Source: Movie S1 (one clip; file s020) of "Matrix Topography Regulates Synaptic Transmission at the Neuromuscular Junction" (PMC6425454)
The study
The authors grow mouse skeletal myotubes, from primary myoblasts or the C2C12 line, on Matrigel-coated poly(urethane acrylate) that is flat or has grooves 200 or 1600 nm wide. Mouse brain-cortex neural stem cells, as neurospheres, are plated on the myotubes and cocultured for about a week. Control cultures have no neural stem cells.

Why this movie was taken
It belongs to the functional tests, in which glutamate (excitatory neurotransmitter) or curare (acetylcholine receptor blocker) is added during filming and myotube movement is tracked. Cell source, substrate, drug and presence of neural cells are not known for this clip. Single panel, inverted light microscope with a colour camera, no fluorescent marker. Recording is stated as 30 frames per second; many frames are repeats. A small, hard-to-read label, probably a clock, is at top right. No scale bar.

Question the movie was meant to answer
Do the myotubes move, where, and does the movement change during the recording?

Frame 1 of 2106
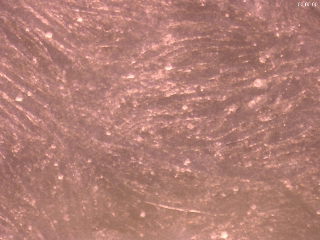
The culture is a dense sheet of skeletal myotubes, the long multinucleate cells that form when myoblasts line up and fuse. Here they run side by side in bundles, seen without label as refractile parallel edges. Bundle direction changes across the sheet: one set runs obliquely, and another sweeps in shallow arcs and meets it at an angle. Such swirling domains are typical of myotubes ordered mainly by their neighbours, so a flat substrate is my guess, though one field cannot settle it. The small round refractile bodies are probably unfused, dying or loosely attached cells. Some could be neural, but no neurosphere or neurite is identifiable.

In mature myotubes, acetylcholine opens nicotinic receptors, the membrane depolarises, the sarcoplasmic reticulum releases calcium and the sarcomeres shorten. In a coculture, glutamate should drive this indirectly by exciting neurons that release acetylcholine, while curare should block it at the receptor. Cultured myotubes can also twitch spontaneously, so movement alone would not prove innervation.

For now the sheet looks largely intact and well fused, with long continuous myotubes and no obvious gaps or detachment. A single frame cannot show whether they are contracting; the coming test is whether myotubes shorten, whether neighbours move together, and whether that changes.

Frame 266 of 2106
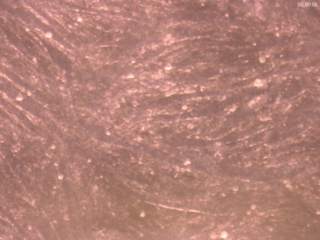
The myotubes hold their length over these first 8 or so seconds, while loose material drifts in the medium above them. The oblique bundles, the arcing bundles and the single bright myotube below them keep the same course, and most round cells resting on the sheet stay in place. Several faint, blurred particles move instead: they travel about two round-cell widths on near-parallel paths, across bundles of different direction. A shared path that ignores fibre direction fits slow flow of the medium, so these particles mark the fluid and not muscle force.

The still bundles argue against a sustained, sheet-wide contraction, which would drag attached cells along the fibre axis and keep them displaced. This does not show that the myotubes are silent. The recording carries only about three new images a second, and a single twitch in cultured muscle typically rises and relaxes within a fraction of a second, so brief or very small twitches could be missed.

The stillness could mean a resting baseline, too little excitatory drive, receptor block or immature sarcomeres. Without knowing the drug or when it was added, these cannot be separated.

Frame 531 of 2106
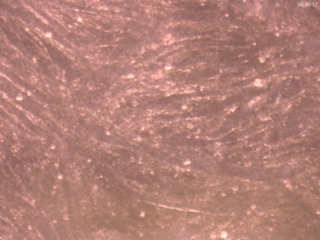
The myotubes still show no resolvable shortening through about 17 seconds. In the oblique bundles near the junction with the arcing ones, the attached round cells keep their spacing along the fibres and the long edges keep their course. Small changes in fine texture do not add up to a consistent displacement.

The longer record narrows the possibilities. Slow tonic tension or peeling from the matrix should build up over these seconds, and neither is seen. Frequent, vigorous beating is also less likely: at about one twitch per second, with each lasting a few tenths of a second, some of the sampled views should have caught a displaced bundle. Rare twitches, or ones too small to resolve here, remain possible.

Probably most of these myotubes are at rest, with calcium held in the sarcoplasmic reticulum. Whether that reflects missing neural drive, blocked receptors or immature contractile machinery remains open.

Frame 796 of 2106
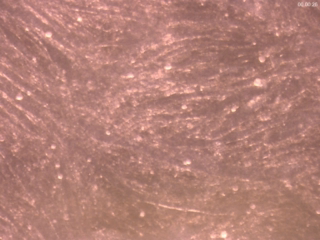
The myotube sheet still shows no resolvable shortening by 26 seconds. The oblique bundles, the arcing bundles and the lone bright myotube keep their course and length, so the resting state inferred earlier continues, with the same caveat about brief twitches between sampled views.

What does change is one small round body on the sheet beside the lower end of the oblique bundles. It slips slightly, by less than its own width, and becomes brighter and sharper over several seconds, while the round cells just above and below it stay put. A contracting myotube would usually pull its attached neighbours along its axis and then return them; this drift is slow, isolated and not seen to reverse. A loosely held cell or dead remnant rolling or shifting in focus in the medium is therefore more likely than muscle force, though a very local pull from beneath cannot be excluded. It says nothing about neural drive or receptor block.

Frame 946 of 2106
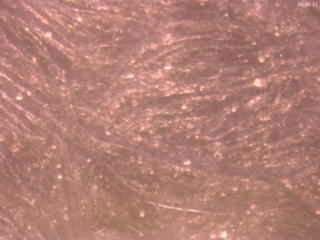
The myotubes still show no resolvable shortening between 26 and 31 seconds. The oblique and arcing bundles and the lone bright myotube keep their course and length, and most cells attached to them keep their spacing, so no sustained contraction has begun. The resting state inferred earlier probably continues, although brief twitches could still be missed.

Beside the lower end of the oblique bundles, the small round body that had brightened now dims and sits slightly further along. The one above it also dims and edges the same way by a fraction of its width, while the one below stays put. Faint particles in the medium drift in roughly that direction too, and faster than before, so drag from moving fluid on loosely held cells is more likely than muscle force.

In the last second a soft shadow dims one corner of the field by about 3% while the myotubes beneath it hold still. That is probably something entering the light path above the dish. Other clips from this camera darken similarly at around 30 to 38 seconds, and drug was added during filming in these tests, so a pipette arriving is my best guess; the shadow does not say which drug.

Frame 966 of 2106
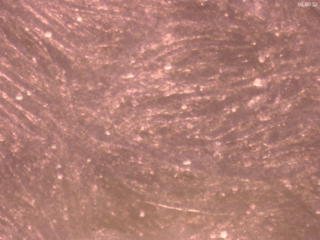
The myotubes stay at rest through this two-thirds of a second, from 31 to 32 seconds on the movie's clock. The arcing myotubes keep their length and bends, and the round cells and small granules along them keep their spacing. The oblique bundles and the lone bright myotube also hold still. Fibre edges change contrast across the arcing region without moving along any fibre, because the shadow that arrived a moment ago is still altering the light.

This interval is a weak test for brief twitches. The recording delivers a new image only about every 0.3 seconds, so there are two or three real views here, and twitches in cultured muscle typically last a few tenths of a second. A large, prolonged shortening would have shown; a quick one could fall between images.

The sarcomeres here are probably not being activated strongly enough to move the sheet. If the shadow is a pipette, this is the moment at which a drug may be arriving, and no response is visible yet.

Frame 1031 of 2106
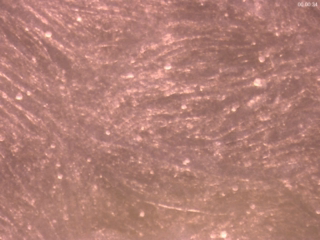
A pulse of moving medium sweeps across the culture near 33.5 seconds, and the myotubes beneath it stay at rest. Within about a second, loosely held bodies in separate parts of the sheet shift together toward the oblique bundles. The outer member of a pair between the arcing bundles and the lone bright myotube swings around its partner, which stays nearly fixed. Two small bodies beside the lower end of the oblique bundles shift the same way by up to about a third of their width, while the one just below them holds its place. The particles drifting in the medium are thrown back the furthest, by one to two round-cell widths.

A common direction across differently oriented bundles, with the freest bodies moving most, is what fluid drag would produce. A contracting myotube would instead pull its neighbours along its own axis, and the fibre edges here do not move by as much as about a twentieth of a round cell's width. The shadow is still over the field as the pulse begins and starts to lift half a second or so later, so fluid being pipetted in is the probable cause. I cannot tell what it contained.

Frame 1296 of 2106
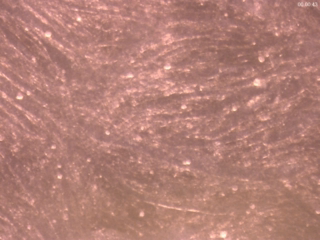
The loosely held bodies settle back after the pulse of medium, and the myotubes stay at rest until 43 seconds. The swung member of the pair between the arcing bundles and the lone bright myotube pivots back beside its partner over about four seconds. The two small bodies beside the lower end of the oblique bundles move back, away from those bundles, over a similar time, while the one just below them never moves. Particles in the medium resume their earlier drift, and the shadow has gone.

Return of the held bodies suggests that each is hinged or tethered to the sheet, so it leans with the fluid and recovers as the flow settles. Four seconds is much slower than relaxation of a twitch, and free particles turning around at the same time point to the medium and not to calcium returning to the sarcoplasmic reticulum. The lower of the two small bodies then keeps creeping on, as a loosely held body would.

If a drug did arrive near 33 seconds, the sheet gives no visible contraction in the nine or so seconds that follow. That could mean no excitatory transmission, a blocker acting on already quiet muscle, or myotubes unable to shorten.

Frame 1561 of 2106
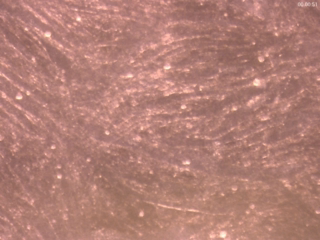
The myotubes stay at rest from 43 to 51 seconds, and no second pulse displaces the bodies resting on them. In the arcing bundles the attached round cells keep their spacing along the fibres, and the oblique bundles and the lone bright myotube keep their length. Nearly everything sits very slightly to one side by the end, by about the same amount in bundles of different direction. That fits slow movement of the whole dish or view, since contraction would shift cells along each fibre's own axis.

Loose material still follows the medium. Faint particles move on by about two round-cell widths, and the lower of the two small bodies beside the oblique bundles dims a little and creeps further toward the still body below it. Near the end the whole field darkens by about half a percent, and nothing jolts, so this passing shade needs no biological reading.

Sustained activation of the sheet is still absent well after the probable addition of fluid. Brief twitches could be missed, and missing drive, blocked receptors and immature sarcomeres all remain possible.

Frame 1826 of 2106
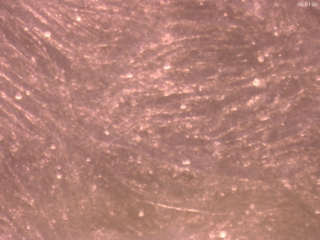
The myotubes stay at rest from 51 seconds to one minute. The round cells along the arcing bundles keep their spacing, the curved myotube edges between them keep their bends, and the lone bright myotube holds its length. A very slight sideways offset is shared by bundles of different direction, so it again fits drift of the dish or view better than shortening. Of the two small bodies beside the oblique bundles, the upper holds its place and the lower creeps on by a fraction of its width, while faint particles continue past in the medium.

Over a minute there is no good candidate for muscle force: the one abrupt movement, near 34 seconds, was shared by loose bodies and free particles and left the fibres still. The sheet probably remains below the activation needed to move it, and it neither detaches nor builds up tension. With no visible contraction before or after the probable fluid addition, this quiet cannot be credited to curare. If the fluid was glutamate, no visible contractile response followed. Brief twitches between images remain possible.

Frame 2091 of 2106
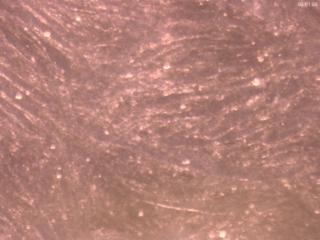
The myotubes stay at rest from one minute to about 69 seconds, almost the end of the recording. In the arcing bundles the round cells keep their spacing and the bent myotube edge between them keeps its curve. The lone bright myotube holds its length, and the barely detectable offset is again shared across bundles, as in drift of the view. The lower of the two small bodies beside the oblique bundles still creeps toward the body below it, and faint particles drift on by one to two round-cell widths, so the medium is still moving slowly over a still sheet.

The record shows a cohesive, well-attached sheet with no sustained or rhythmic contraction, before or after the probable fluid addition near 33 seconds. Probably most myotubes never reach enough cytosolic calcium to shorten visibly, or their sarcomeres are too immature to use it. In another nerve-muscle coculture, myotubes grown without neurons did not contract at all, while innervated ones contracted spontaneously and did so more after glutamate (PMC7599749). This quiet would fit muscle lacking effective nerve input, but with the drug and neural content unknown, receptor block and immaturity remain possible, as do brief twitches between images.

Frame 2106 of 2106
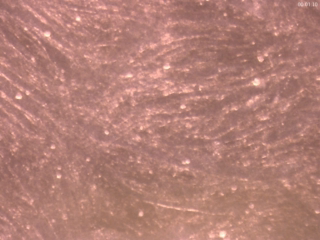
The myotubes stay at rest through this last half second, to 1 minute 10 on the movie's clock. In the arcing bundles the round cells, the granules beside them and the fibre edges keep their spacing, and the oblique bundles and the lone bright myotube hold their length. Only one or two new images fall in this interval, so it rules out a held contraction but not a quick twitch.

Half a second of quiet adds little. The recording ends as it began, with a cohesive, adherent sheet and no sustained or rhythmic contraction. The only abrupt movement, near 34 seconds, belonged to loose bodies and particles carried by the medium. Whether drive, receptors or sarcomere maturity is limiting stays unresolved.

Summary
Skeletal myotubes shorten when membrane depolarisation releases calcium from the sarcoplasmic reticulum and activates the sarcomeres. Acetylcholine can trigger this, but cultured myotubes can also twitch spontaneously. This culture is a dense, adherent sheet in which oblique and arcing bundles meet at an angle. From 0 to 70 seconds the bundles, and the lone bright myotube below them, keep their length and course. Apart from a slow offset shared by the whole view, no part of the sheet free of loose bodies shifts by more than roughly a twentieth of a round cell's width. No sustained or rhythmic contraction appears.

What moves is loose material. Faint particles drift in the medium on near-parallel paths throughout. A shadow dims the field from about 31 to 34.5 seconds, and near 33.5 seconds these particles are thrown back while loosely held bodies in several places lean the same way, then recover over about four seconds. This was probably fluid being pipetted in, which would make it the drug addition. The myotubes beneath do not visibly respond. Most are probably resting, for unknown reasons.

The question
Answered for visible, sustained or rhythmic movement: the myotubes do not contract, and this does not change during the recording. Frames 1, 796, 1561 and 2106 show the same bundles at the same length. The abrupt movement between frames 1005 and 1041 is best explained by medium flow, because free particles and hinged bodies share its direction across differently oriented bundles while the fibres stay still. If it marks the drug addition, the sheet is quiet both before and after. The recording carries only about three new images a second, so brief or very small twitches could be missed. Without the drug's identity or the neural content, the movie cannot show a curare block or innervation; if glutamate was added, no visible response followed.

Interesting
1. Loose bodies act as flow markers here. One small body beside the oblique bundles creeps about its own width toward its still lower neighbour (frames 1 to 2106), and one member of a pair pivots around its partner near frame 1013 and swings back. I am confident that these movements are not carried by the sheet; drag by the medium is the likely cause. A mock addition of plain medium should reproduce them, and tracking bodies on the sheet without this control could mistake flow for contraction.

2. The sheet stays quiet after the probable addition. In another coculture, myotubes without neurons did not contract, while innervated ones contracted spontaneously, did so more after glutamate and stopped with tubocurarine (PMC7599749). This clip would fit muscle without effective nerve input, but confidence is low. Direct electrical stimulation would show whether the sarcomeres can shorten, and calcium imaging with glutamate then curare would test transmission.

3. Oblique and arcing bundles meet at an angle, so opposing pulls could partly cancel and hide weak contraction. The geometry is clear; the mechanical effect is a guess. Traction force microscopy during electrical stimulation, comparing such junctions with parallel regions, would test it.

